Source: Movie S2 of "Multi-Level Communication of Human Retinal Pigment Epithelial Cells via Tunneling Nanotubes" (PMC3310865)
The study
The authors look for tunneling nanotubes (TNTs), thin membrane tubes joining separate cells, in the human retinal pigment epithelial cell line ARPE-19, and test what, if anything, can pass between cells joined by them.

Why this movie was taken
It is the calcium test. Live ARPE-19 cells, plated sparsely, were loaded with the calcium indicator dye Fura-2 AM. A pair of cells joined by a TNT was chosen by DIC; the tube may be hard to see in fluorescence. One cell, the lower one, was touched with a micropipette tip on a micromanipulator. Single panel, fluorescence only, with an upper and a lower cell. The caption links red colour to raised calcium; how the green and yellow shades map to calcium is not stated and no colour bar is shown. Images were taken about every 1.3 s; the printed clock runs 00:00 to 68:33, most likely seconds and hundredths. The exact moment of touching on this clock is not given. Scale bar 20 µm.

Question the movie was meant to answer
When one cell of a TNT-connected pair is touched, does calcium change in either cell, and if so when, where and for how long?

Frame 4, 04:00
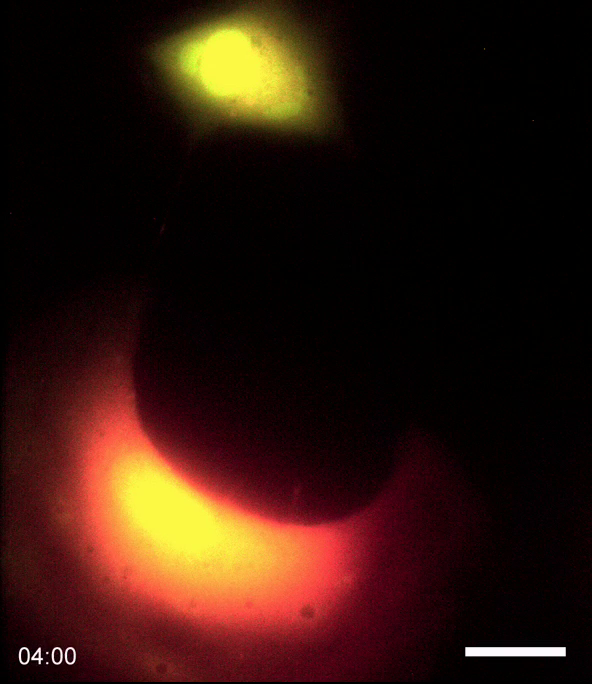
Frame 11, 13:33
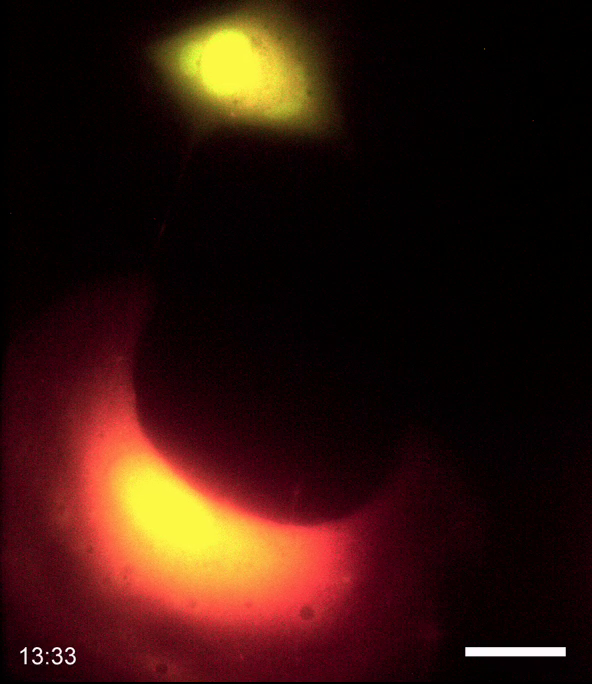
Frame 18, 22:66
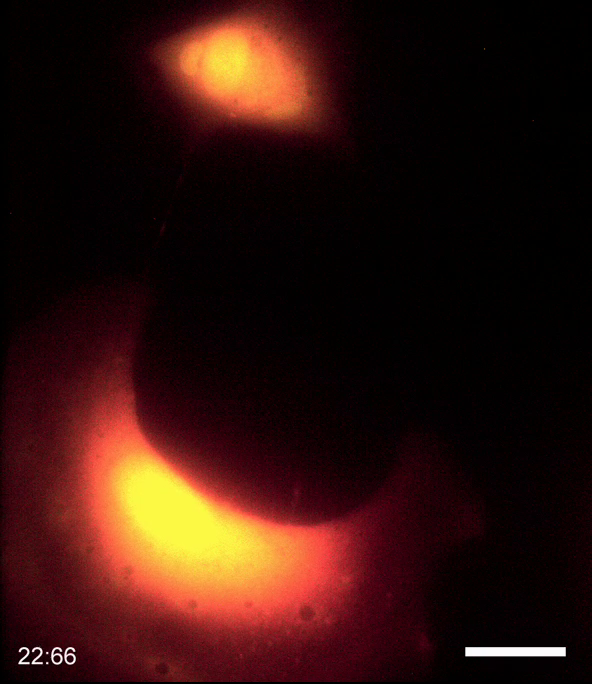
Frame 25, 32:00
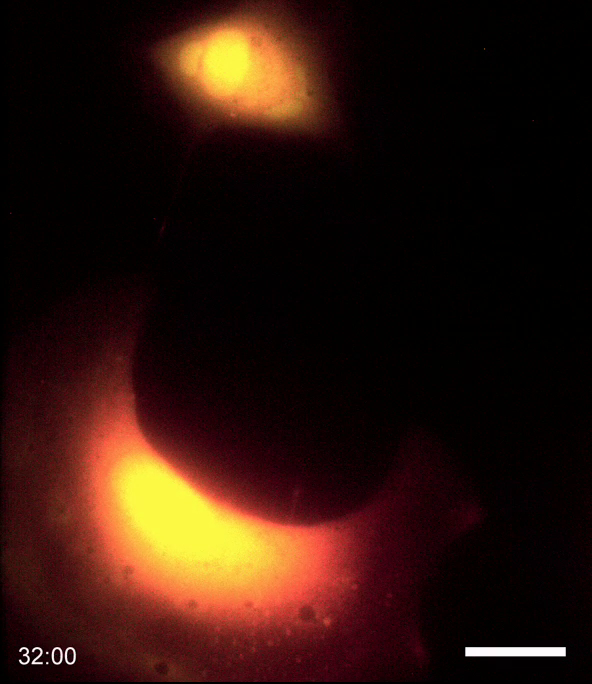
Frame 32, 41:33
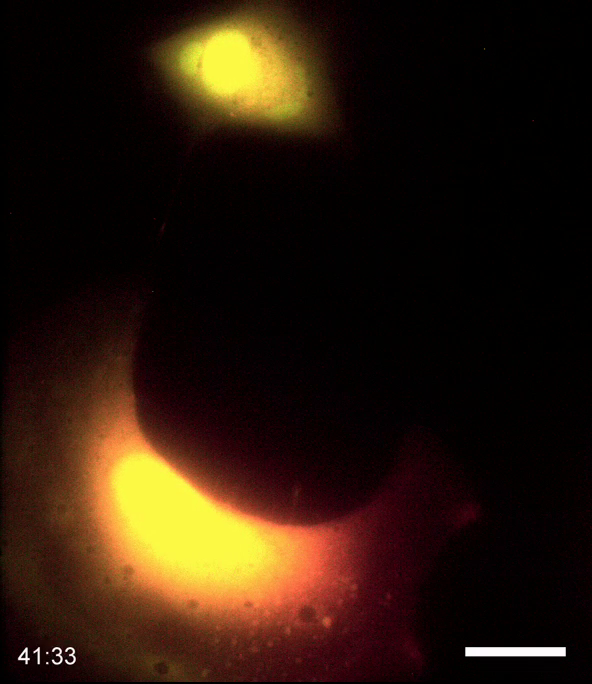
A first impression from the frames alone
The thread's swelling shifts toward high calcium before the upper cell responds, then partly reverses. Frames: the swelling loses resting signal and gains high-calcium signal after the wave reaches the lower cell's thread-side arm, while the upper cell still reads near rest. The thread's middle and upper stretches become more visible around the upper cell's rise (frames 14-18), and the swelling later regains resting signal. Known: diffusing ATP would not need to change calcium inside a tube first, although a tube can carry its own purinergic receptors. Inference: the thread holds dye-filled cytoplasm continuous at least with the lower cell, and the swelling could be a relay site containing ER or mitochondria. The signal is only slightly above background, and out-of-focus light from the lower cell could contribute.

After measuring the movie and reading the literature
Calcium rises in the thread before second cell
In the one pair of cells filmed, after the lower cell was touched a small swelling on the thin thread joining the cells showed a calcium-like colour change before the upper cell did, an order the source paper had already plotted.

What is seen in one cell pair is an order of events. What carries the signal, and whether the swelling does anything, is untested: no cut thread, receptor blocker, organelle marker or unconnected cell is available, and the other movie has no calcium signal.

After the lower retinal pigment epithelial cell is touched, a calcium wave crosses it and reaches the arm bearing the thread at about 3.5 s. The upper cell stays flat through frame 10, first departs at frame 12 and is half changed at 18.0 s. In between, the bright swelling on the thread changes. In frames 8-10 its red is above, and its green below, every value of the late recovered period in 3 of 3 frames; its red-to-green ratio is 13, against 5 late on. None of 500 off-thread patches changes as much, and a hot pixel beside the thread does not change. The swelling then recovers with both cells.

The earlier start claimed by the first reader, frame 4, is not secure. Only 1 of 4 frames from 4 to 7 is clearly changed, and the ratio rebounds in frames 6-7. The whole field also jumps about 1.3 um between frames 3 and 4, which explains the apparent slide of the swelling and spoils the earliest green loss. No exact onset could be fitted. The rest of the thread brightens in red only; in its middle the change is not much above the wander of neighbouring strips. The data are 8-bit and floor-clipped, so the size of the ratio is unreliable.

The simplest reading is dye-filled cytoplasm in the thread with calcium, or a calcium-releasing messenger, creeping along at about 1.8 um/s, compatible with buffered diffusion (inference). The upper cell's thread side leads by about 0.5 s in 3 of 3 brightness bands, each barely beyond its error; released ATP would predict that too, and remains the main rival.

The paper already has this. Figure 4K-L puts a region on this thread and plots it rising after the stimulated cell and before the connected one; the text reports a transient calcium peak inside the tube and takes it as favouring diffusion. Thickenings and mitochondria in other tubes are shown in Figures 1 and 6. A review cites earlier work titled as active calcium propagation within nanotubes (not opened). The observation stands, with a narrower start and an added control, and is not new.

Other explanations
1. Out-of-focus light from the lower cell. Against: adjacent strips removed and parallel strips flat; the arm is finished by frame 5 while the swelling is fully changed only from frame 8; local R haze changes 3.6 to at most 4.9 while core R goes 13.6 to 23.9. 4%.
2. Dish nudge or exposure misregistration. The nudge is real and may explain the early green loss. Against as whole cause: frames 8-10 differ from frames 4-7 and 40-51, all after it. 4%.
3. Display floor clipping. About 65% of background G pixels are zero, so R/G size is unreliable. R is not clipped in the swelling core and rises too. Affects size, not order; no raw data to test.
4. Diffusing ATP acting on receptors in the thread, then the upper cell. Could give the same order. ATP crosses 26 um in about 1-2 s, so the delay needs slow release or a threshold (inference); the thread side of the upper cell is also the nearer side, so a check does not discriminate. The paper says unconnected cells did not respond but none is in this movie. Untested; 25%.
5. Depolarisation opening calcium channels, shown for neuron-astrocyte nanotubes. Does not predict a slow change in the swelling first; the authors disfavour it on timing. 5%.
6. Mechanical pull through the thread. Both cells shift together, so no relative stretch was found. 2%.

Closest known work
Nearest: PMC3310865, the source (opened): same pair, same order, tube trace plotted. What is left: only that the readable signal sits at a swelling, plus the off-thread control and the nudge correction.
PMC3469499 (opened): astrocyte-to-neuron nanotubes carry depolarisation and calcium, with receptor blockers; cell traces, and the passages read describe no trace along the tube.
PMC7956326 (review, opened): says calcium flux through nanotubes is widely studied; cites Smith, Shuai and Parker 2011 (active generation and propagation of calcium signals within nanotubes) and Lock 2016 (IP3 through gap junctions). Both seen as citations only, not found by searches 25, 26, 34, not opened. By title, Smith 2011 anticipates the relay idea.
PMC5788888 (review, opened): dendritic-cell calcium flux through nanotubes, lost on M-Sec knockdown.
PMC8851476 (opened): no passage matched the words searched.
PMC4896004 (abstract only): hypothesis of signalling by mitochondria inside nanotubes.

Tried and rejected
Sigmoid half-time for the swelling failed (0-5.6 s); epoch means and frame counts used instead. First registration suggested the upper cell alone jumped, a possible tug; block and edge shifts were ambiguous; high-pass correlation showed both cells move together, so the tug was dropped. Vacuole tracking too noisy. Pixel time map of the upper cell had edge artefacts; brightness-matched regions replaced it, with the lower-cell wave as positive control (mid 1.73 s, left 3.13 s; right-hand fit failed). My first draft put the swelling 8-10 s ahead of the upper cell; the frame counts support 6-9 s before half-change. First draft also left out the lower stretch, the frame 6-7 rebound and the off-strip wander; now given. The arm/upper trace model cannot separate a true intermediate from a mixture. A speed from mid and upper stretches was not attempted (red only).

